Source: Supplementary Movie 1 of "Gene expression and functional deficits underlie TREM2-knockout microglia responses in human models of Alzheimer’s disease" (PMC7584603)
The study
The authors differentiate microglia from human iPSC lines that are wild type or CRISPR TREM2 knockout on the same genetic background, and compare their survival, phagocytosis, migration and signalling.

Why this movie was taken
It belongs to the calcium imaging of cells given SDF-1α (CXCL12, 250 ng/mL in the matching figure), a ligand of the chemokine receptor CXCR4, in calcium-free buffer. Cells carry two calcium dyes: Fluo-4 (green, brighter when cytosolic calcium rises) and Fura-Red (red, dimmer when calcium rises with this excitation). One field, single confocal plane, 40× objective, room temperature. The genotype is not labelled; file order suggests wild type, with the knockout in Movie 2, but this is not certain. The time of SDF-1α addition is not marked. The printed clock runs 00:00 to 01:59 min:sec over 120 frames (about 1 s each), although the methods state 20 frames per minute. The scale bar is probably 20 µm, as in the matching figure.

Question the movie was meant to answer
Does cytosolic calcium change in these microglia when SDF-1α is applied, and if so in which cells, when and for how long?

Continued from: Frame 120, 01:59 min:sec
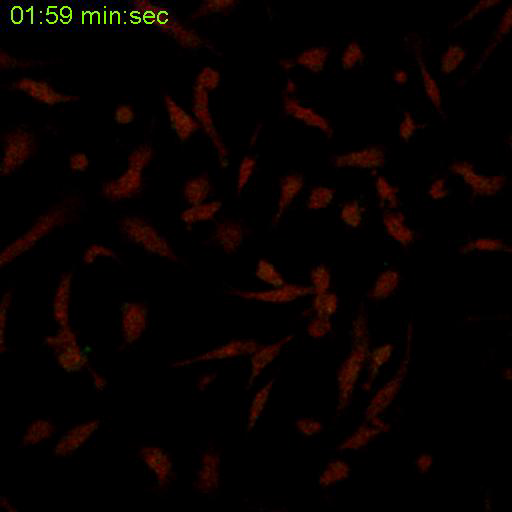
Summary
These microglia carry a calcium signal that they can switch on from internal stores. In the proposed pathway, known from other leukocytes, SDF-1α binds CXCR4, G protein βγ subunits activate phospholipase C-β, IP3 opens endoplasmic reticulum channels, and pumps then clear the calcium. The movie shows only calcium; the molecular steps are inferred. Fluo-4 brightens up to more than tenfold while Fura-Red usually dims by one or two tenths, and in a few cells hardly at all. Focus drift would move both together.

One cell fires alone at 00:12 and recovers by about 00:24, losing about 30% of its remaining excess each second. From 00:33 many scattered cells release calcium within seconds, and others join until about 00:40. By 00:38 roughly a quarter of visible cells are, or have been, active, and about a third by 01:10. Many clear calcium within several seconds, but some stay high longer and some repeat. Isolated events continue to about 01:07. The field is near baseline from 01:15, probably because IP3 fell or stores lost calcium they could not replace, except for one cell that fires at 01:55.

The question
The movie answers this partly. Cytosolic calcium clearly rises, in a minority of cells of varied shape. The quiet field at 00:31–00:32, onset at 00:33–00:34, spread of activity at 00:35–00:40, isolated events such as 01:00, 01:07 and 01:55, and near-complete quiet from 01:15 show when. Single signals last from a few seconds to about 30 s, and the burst about 40 s. If the methods' 20 frames per minute is correct, these times would triple.

It does not prove SDF-1α caused the burst: addition is unmarked, there is no buffer-only or CXCR4-blocked control, and single cells fire before and long after it. Supplementary Movie 2 shows a smaller burst, about six of some 45 cells, beginning at almost the same clock time, so a shared addition step near 00:30 is likely. Shear from that step could contribute, though shear signals in such cells reportedly need external calcium [PMC12424127]. Genotype cannot be judged.

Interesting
1. The cell touching a rounder neighbour fires twice (peaks about 00:34 and 01:07, the second half as large) while that neighbour stays silent. Responsiveness may be a property of each cell, such as its CXCR4 level or store content, rather than passed by contact. Moderately sure; test with repeated SDF-1α pulses, then CXCR4 staining and ionomycin on the same cells.

2. Several cells repeat without external calcium: the teardrop-shaped cell near 00:36, 00:42 and 00:53, a tiny cell or fragment at 00:34, 00:42, 00:50 and 01:05, and the right-hand curved cell at 00:35 and 00:41. Gaps lengthen before the first two stop. SERCA may recycle calcium until stores run down or CXCR4 desensitises. The repeats are clear, the mechanism a guess; test by restoring calcium, giving ATP, and measuring store calcium with an endoplasmic reticulum sensor.

3. Cells that fire also reshape more than silent ones, slightly before the burst and more clearly after it. Motile cells may be the more excitable, rather than calcium driving the movement: in iPSC microglia, migration toward ADP survives loss of store release [PMC12424127]. Moderate confidence in the link, low in direction; test by tracking outlines with stores emptied before SDF-1α.

4. The cell that fired at 00:12 shows no clear response in the burst. Spontaneous firing may leave a cell refractory, or it may lack ligand sensitivity. Low confidence, one cell; test with long baselines, varied delays before SDF-1α, and a CXCR4 antagonist.

